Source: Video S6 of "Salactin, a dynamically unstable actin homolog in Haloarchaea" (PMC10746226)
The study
The authors study Salactin, an actin homolog in the salt-loving, rod-shaped archaeon Halobacterium salinarum. They film tagged protein in living cells, test purified protein, and compare cells with and without the gene in standard and low-phosphate media. Low phosphate is used because it lowers the number of chromosome copies per cell.

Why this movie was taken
It shows the tagged protein in cells grown in low-phosphate medium, for comparison with standard rich medium. The strain (hsJZ52) carries the native salactin gene plus a plasmid expressing Salactin fused to the green fluorescent protein msfGFP from a strong constitutive promoter. Single grey-scale fluorescence channel; brighter means more Salactin-msfGFP. The cell outline is not shown. The methods for this type of imaging give live cells under an agar pad at 37°C, one image every 30 s for 30 min to 1 h; the interval for this file is not stated, and no clock is visible in the frames supplied. Scale bar 2 µm. The low-phosphate condition comes from the main text, not the caption.

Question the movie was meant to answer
Where is Salactin-msfGFP in cells grown in low phosphate, and does its distribution change over time?

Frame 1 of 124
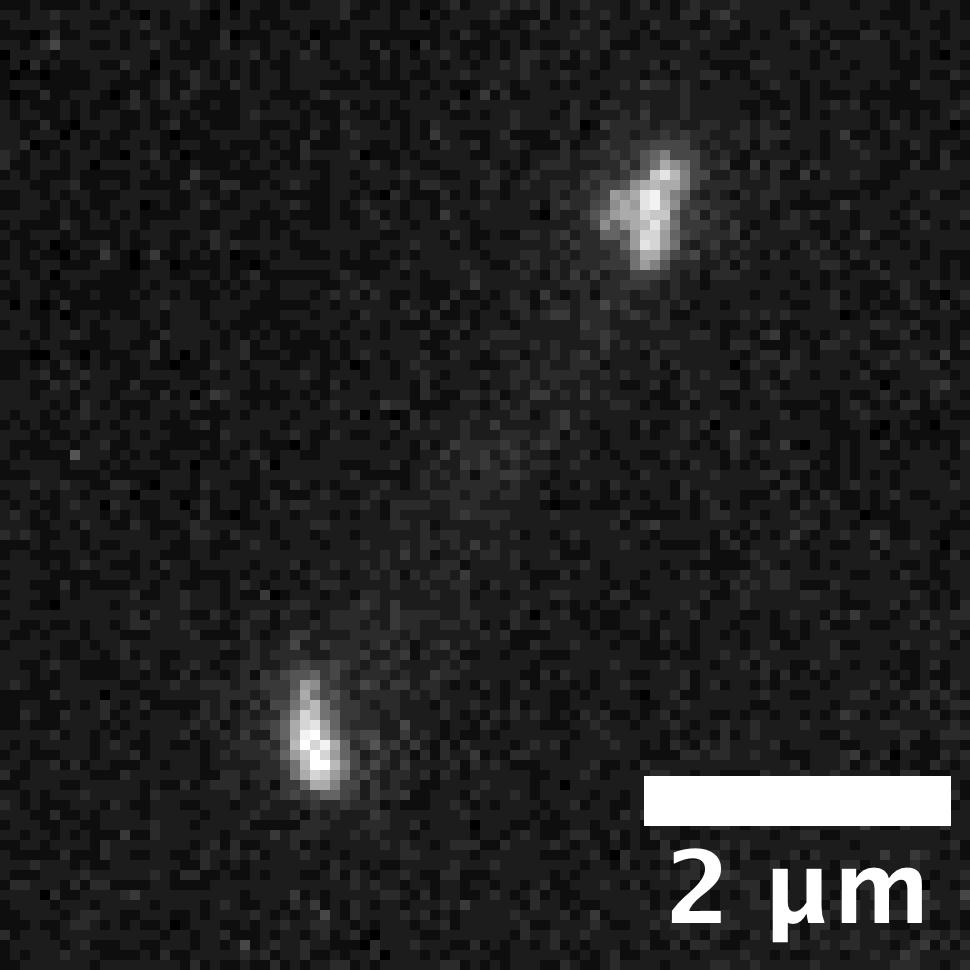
Salactin is an actin homolog, so its subunits should bind ATP, assemble into filaments and fall apart after hydrolysis. The published work on Salactin describes dynamically unstable filaments that grow inward from the poles of *Halobacterium salinarum* and then collapse, and it links the protein to even sharing of chromosomes when copies are few. Low phosphate creates that situation by reducing this normally polyploid cell's chromosome number. The movie asks where Salactin sits under these conditions and whether it moves. The msfGFP fusion is made constitutively alongside untagged native protein, so filaments are probably mixed, and extra expression could favour assembly.

At the start, Salactin is concentrated in two assemblies about 4 µm apart, joined by a very faint haze that probably marks unassembled protein in the cytoplasm. This fits one rod with Salactin at both poles, although without an outline two cells end to end cannot be ruled out. Each assembly is roughly 0.7 µm long: one tapers toward the cell interior, while the other is forked, suggesting several short filaments or bundles rather than a single round cluster. No long filament crosses the cell body. Short polymers or static aggregates could both look like this; only change over time will separate them.

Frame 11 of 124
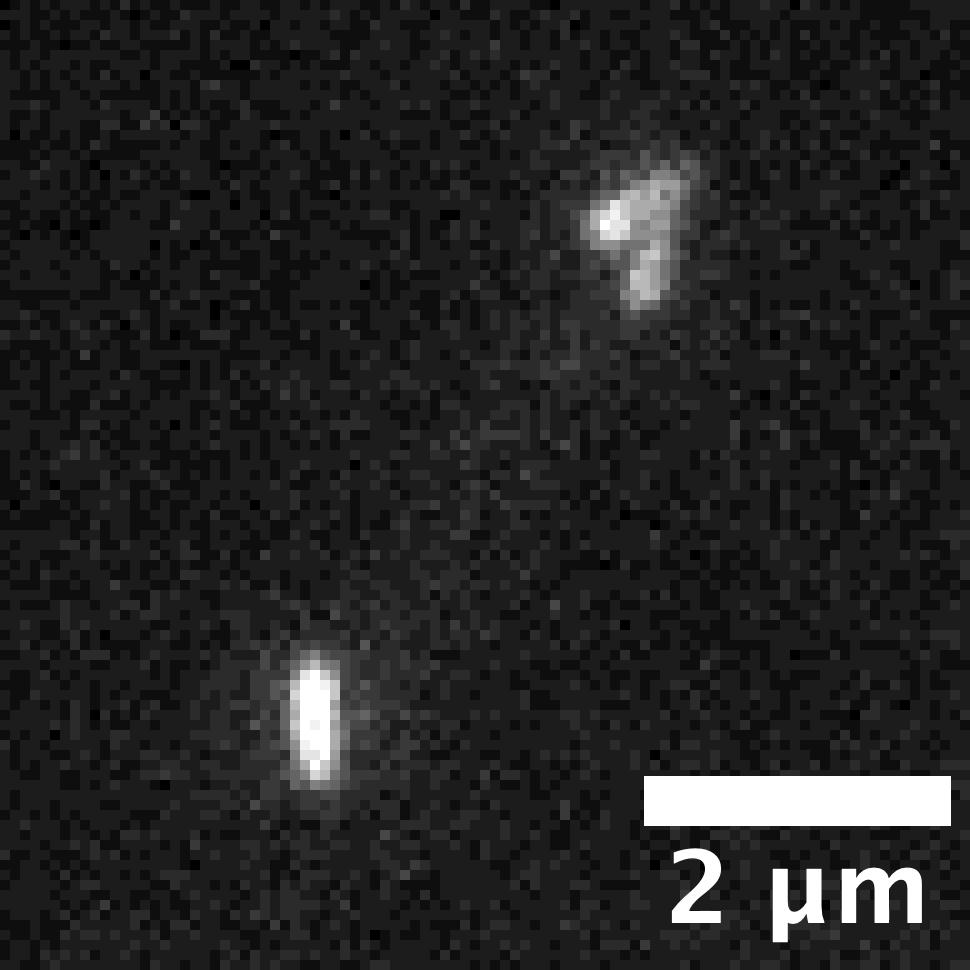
Salactin stays concentrated at both presumed poles, but the assemblies are not rigid. The forked one opens into a clear V, its two arms joined on the poleward side and pointing inward, with the inner tip about 0.2 µm farther in. This supports the earlier reading of several short filaments or bundles rather than one clump. Subunit addition, splaying of existing bundles or rotation of the assembly could each produce it.

The opposite assembly remains a rod about 0.7 µm long. It dims and brightens again without lengthening, so tilt or focus may explain this as well as protein exchange.

Near mid-cell, a faint Salactin spot forms, persists for a few frames and disperses, followed by a fainter, brief streak nearby. These are probably short-lived polymers that nucleated away from the poles or broke off, although movement through the focal plane is possible. Neither polar assembly has collapsed or grown a long filament.

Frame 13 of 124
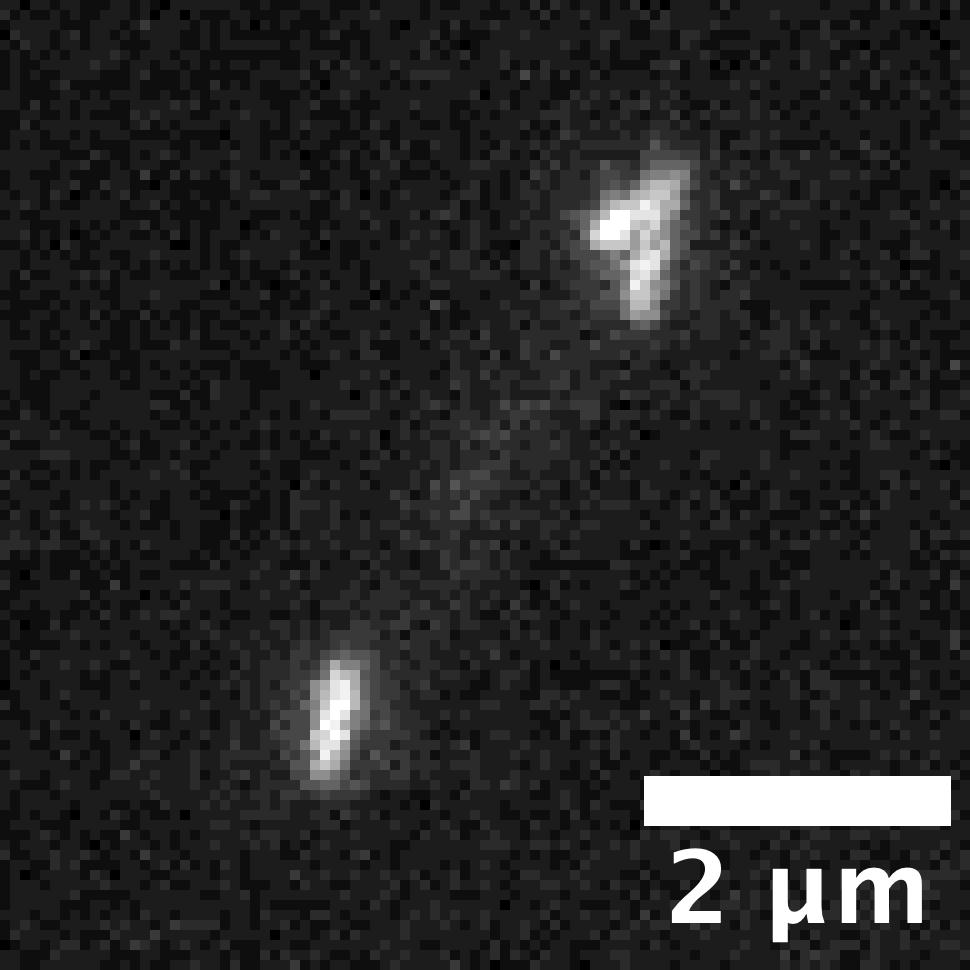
Salactin at the rod-shaped pole behaves like a short, stiff bundle that is held in place but free to swing. It first tilts slightly one way, then its inner end moves about 0.2 µm toward the cell's long axis while its outer end stays nearly still. The bundle remains straight and about 0.7 µm long, so this is pivoting rather than growth. The forked assembly does not turn with it, which argues against the whole cell rolling. Thermal motion of a bundle loosely anchored near the pole is the simplest guess, although confinement by the narrow cell could also limit its swing. The bundle also dims, and tilt out of focus can explain that without subunit loss.

At the other pole, the V persists and its arms brighten, but its inner tip barely advances. A faint, diffuse streak reappears near mid-cell, too weak to separate a brief polymer from unassembled Salactin. No clear elongation or collapse has occurred.

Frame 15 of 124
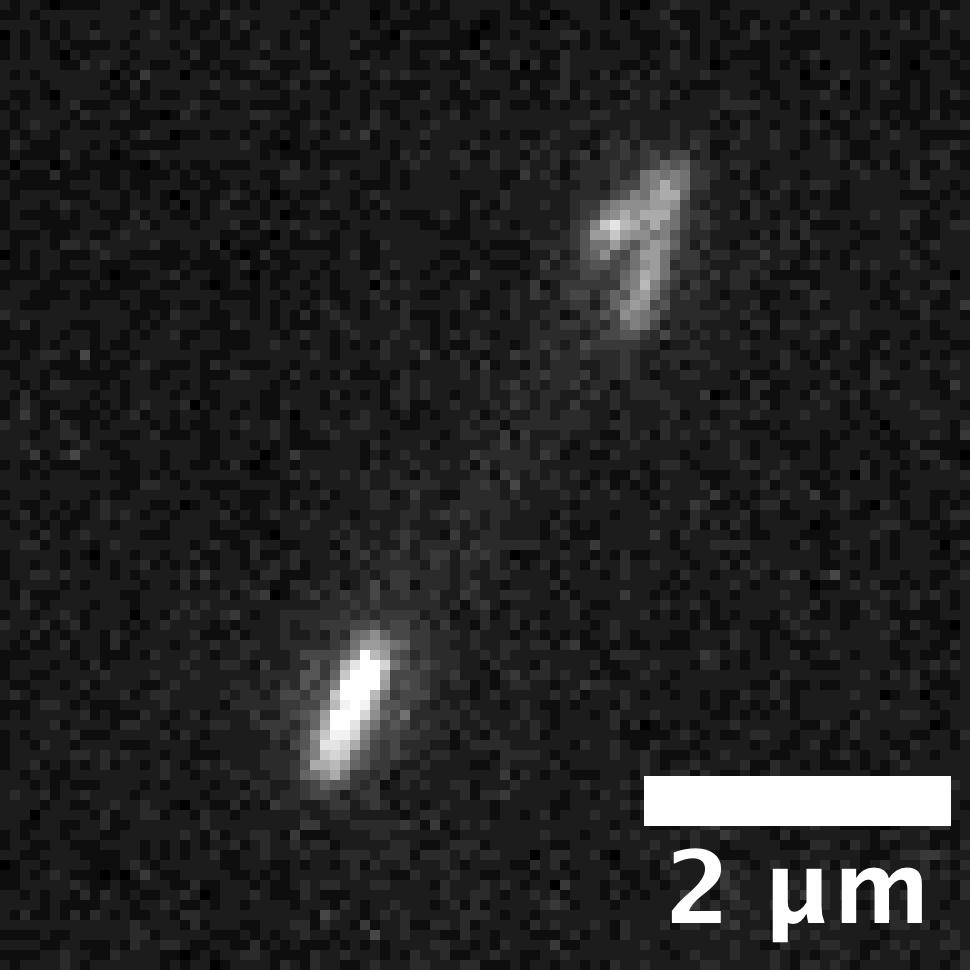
The Salactin bundle at the rod-shaped pole keeps swinging toward the cell's long axis and may now be lengthening. Its outer end stays put while its inner end advances about 0.2 µm over two frames, turning the straight bundle by roughly 5–10°. It is also about 0.2 µm longer, near 0.9 µm, and clearly brighter. Added subunits would explain both, but so would a bundle that had been tilted in depth coming to lie flatter in the focal plane, and brightness alone makes its ends look farther apart.

At the opposite pole, both arms of the V hold their length and then dim together in a single step. This is not a collapse from the tips. A slight tilt of the cell could brighten one pole and dim the other, although the arms remain fairly sharp; thinning of the bundles, with subunits moving through the cytoplasm to the other pole, is a more speculative alternative. The mid-cell streak fades back into diffuse haze, so no lasting polymer formed there.

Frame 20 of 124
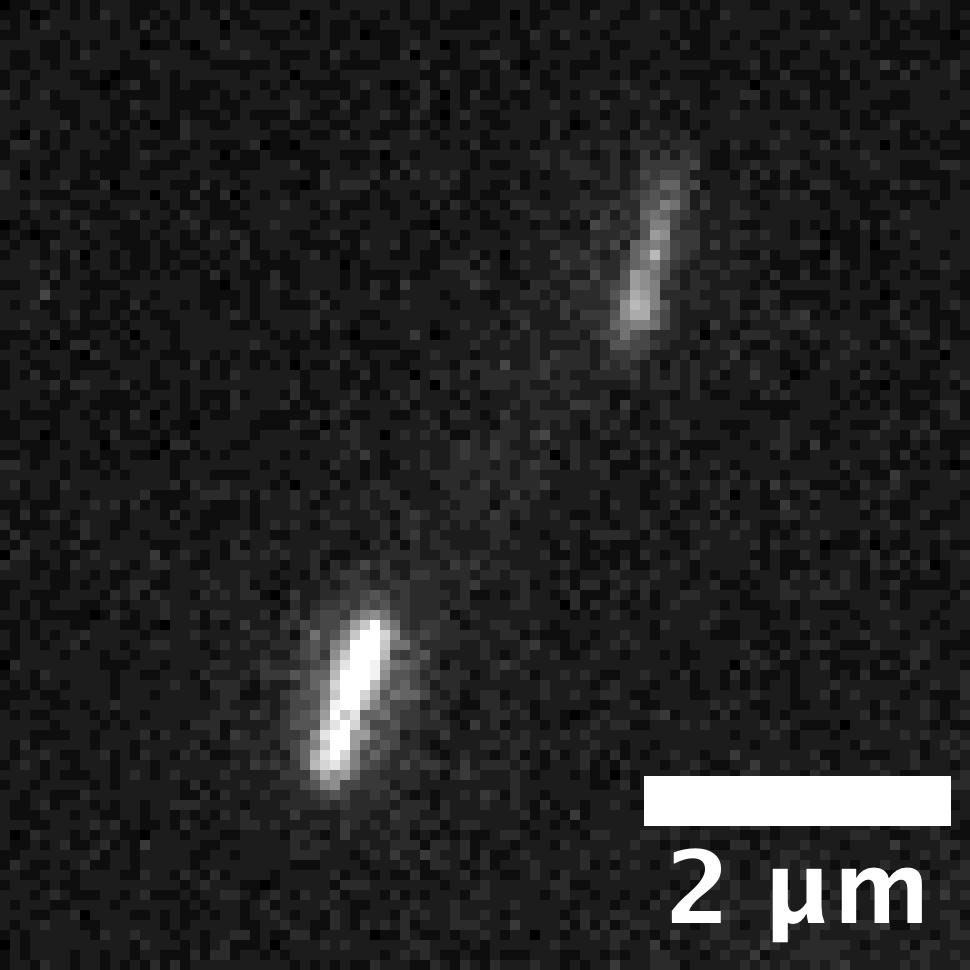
Salactin probably undergoes its first clear collapse here, at the forked pole. The shorter arm of the V holds its shape, then vanishes within one frame step and stays gone, while its neighbour persists. Had it swung onto the surviving arm, that arm should have brightened, and it did not. The haze along the cell body rises slightly just afterward, as expected if released subunits spread through the cytoplasm, though it is close to noise. Tilting out of focus remains possible. Abrupt loss of one polymer beside a stable one fits dynamic instability, in which each filament switches to disassembly independently, and argues against a static aggregate.

The surviving arm's inner tip advances only about 0.1 µm. At the opposite pole, the bundle now reaches roughly 1.1 µm: its inner end moves about 0.15 µm inward while its outer end stays nearly fixed. It stays bright throughout, so this strengthens the case for subunit addition, perhaps fed by recycled protein, although flattening into focus could still contribute. It also bows briefly, so it is not perfectly stiff.

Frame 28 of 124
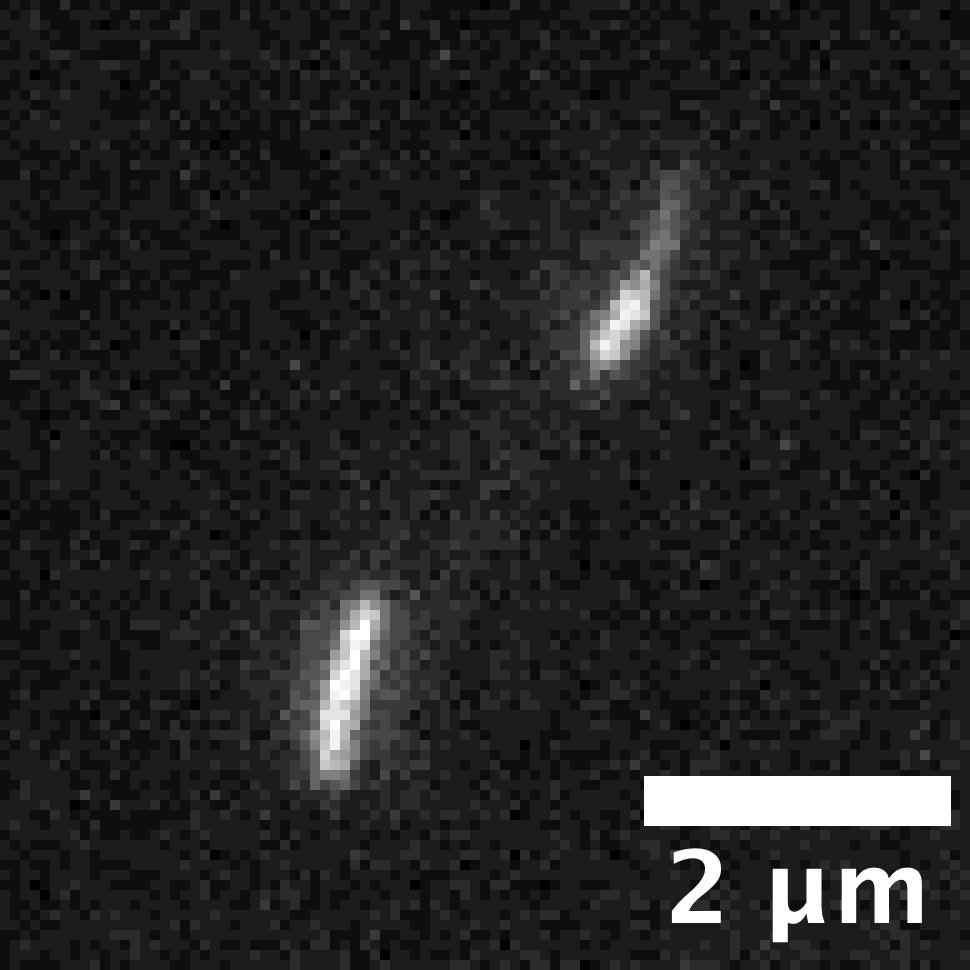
Salactin at the formerly forked pole now seems to be elongating into the cell. The surviving arm's outer end stays nearly fixed while its inner tip moves about 0.3 µm toward mid-cell, making it roughly 1.5 µm long. The tip advances in small steps and remains ahead even when the signal briefly dims, so subunit addition explains this better than brightness alone. The missing arm does not return, which supports its collapse.

The growing structure is not uniform: its inner half is brighter and bends toward the cell's long axis, while its outer half is thin and faint. Two overlapping filaments joined at an angle could produce this, as could a single bundle tilted in depth.

The opposite bundle becomes thinner and dimmer, and its inner end advances only about 0.1 µm, so net growth there is slight. Lateral subunit loss or sliding between filaments is possible, but a focus change could also dim it. Bleaching alone would not, since the other pole brightens. Neither bundle collapses.

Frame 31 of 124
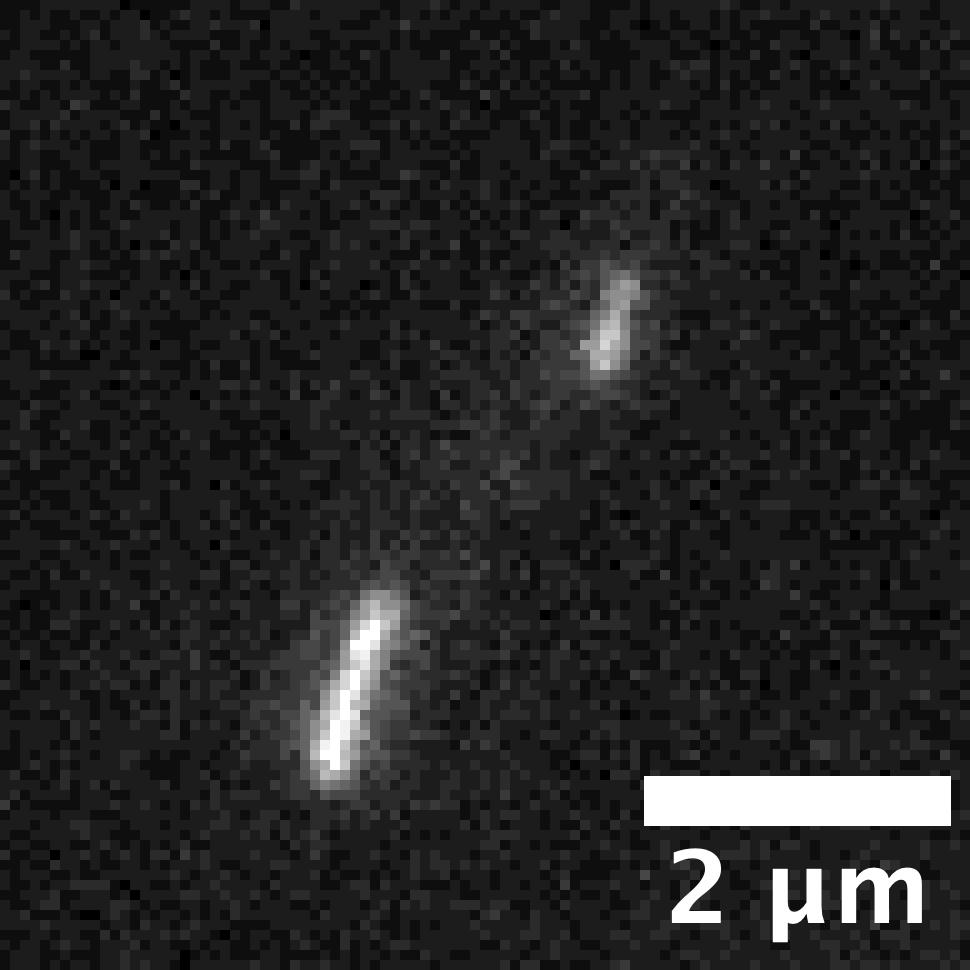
Salactin at the formerly forked pole appears to collapse abruptly, the strongest sign so far of dynamic instability. Its bundle keeps its roughly 1.5 µm length and its inner half brightens, then within one frame step the thin outer half vanishes. A dimmer piece about 0.7 µm long remains, with its inner tip almost unmoved. The loss is therefore mainly on the poleward side, through disassembly from that end, severing, or collapse of one of two overlapping filaments; a single step cannot show which. The remnant also turns by roughly 15°, as if it had lost its polar attachment.

Diffuse Salactin rises along the cell body at the same moment, as expected if subunits are released. That makes simple tilting out of focus less likely, though it remains possible for the remnant's dimming.

The opposite bundle stays bright and near 1.3 µm, swinging only slightly toward the cell's long axis. The two poles thus seem to switch independently, and any recycled protein has not yet visibly lengthened this bundle.

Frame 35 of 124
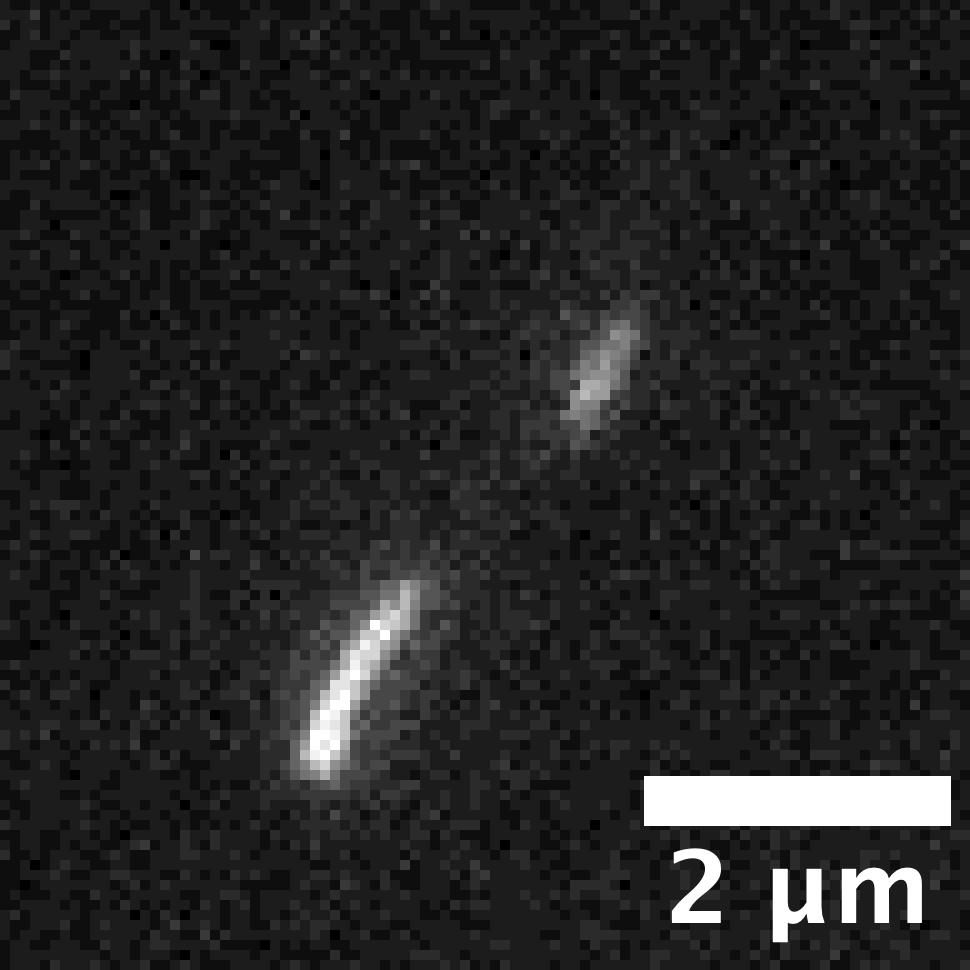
The Salactin remnant at the formerly forked pole now seems free of its polar anchor. Both its ends move toward mid-cell, by roughly 0.3–0.4 µm in total, with more than half of that in the first step and little afterward. Its length stays near 0.7–0.8 µm, so it is displaced rather than simply elongating. This supports the suspected detachment, and faint diffuse Salactin poleward of the remnant suggests that cytoplasm extends beyond it. Passive drift of a loose filament is the simplest guess; treadmilling, with subunits added at the inner end and lost at the outer, would look the same without marks along the filament.

The remnant also dims slightly over later frames, perhaps by losing subunits or tilting out of focus, but no second abrupt collapse occurs.

The opposite bundle's outer end stays nearly fixed while its inner half bends toward the cell's long axis, straightens and bends again. It is therefore flexible and still anchored. Measured along its curve it gains about 0.15 µm in four frames, roughly as much as over the previous ten, so its growth may have sped up after the loss at the other pole. A larger free pool would explain that, but so short an interval cannot prove it, and flattening into focus could add to the apparent length.

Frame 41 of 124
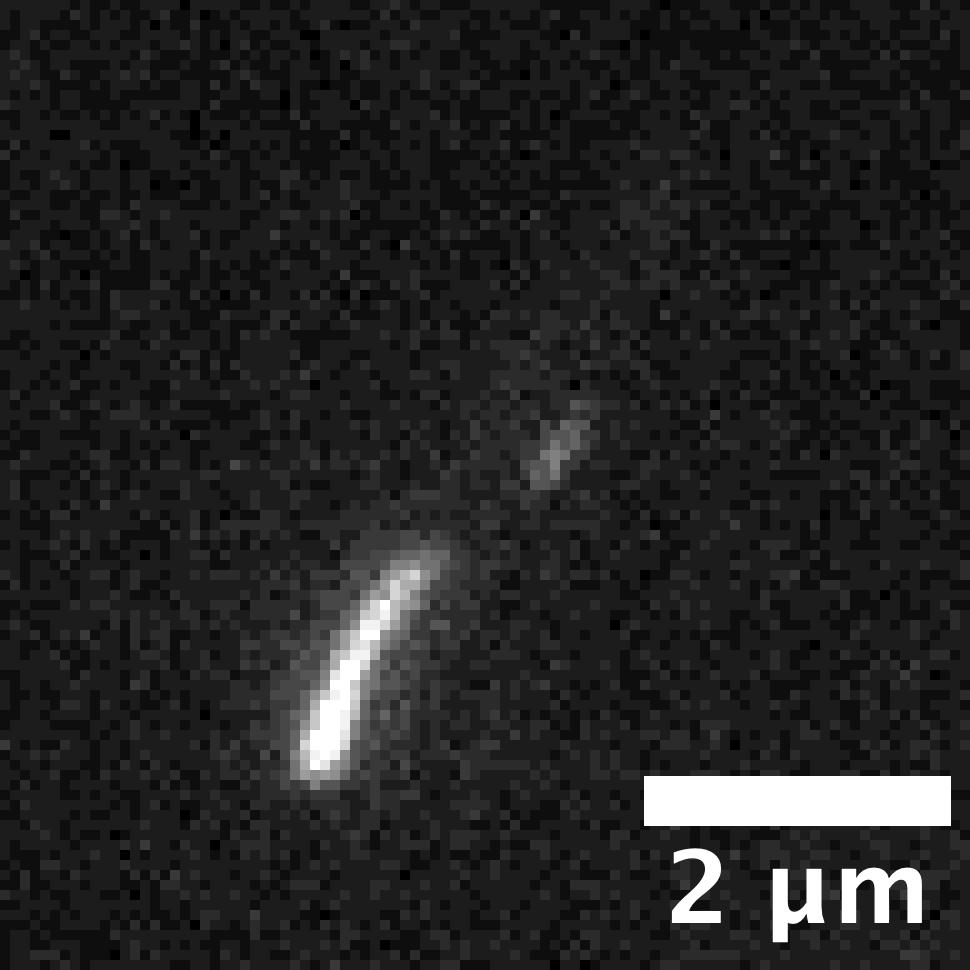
Salactin in the loose remnant probably undergoes another abrupt partial collapse, leaving a small, freely moving piece. Within one frame step it shrinks to a dim spot about 0.35 µm long and loses more than half of its total signal, which then stays low. It next drifts back toward its former pole, reverses, turns and travels roughly 0.5 µm toward mid-cell. This back-and-forth movement weakens the treadmilling alternative, which should advance in one direction. The piece sometimes looks longer again, up to about 0.5 µm, so tilt in depth contributes to its apparent length, but tilt alone would not readily remove signal so lastingly. Moving out of focus remains possible. Diffuse Salactin still extends toward the vacated pole, where no new filament forms.

The opposite bundle gives the clearest case of sustained growth: its outer end stays fixed while its inner tip advances about 0.2 µm over several steps, reaching about 1.6 µm along its curve, or roughly 0.03 µm per frame. Protein released by the remnant may feed this. Its inner end bends and straightens repeatedly, but bending alone cannot explain the advance.

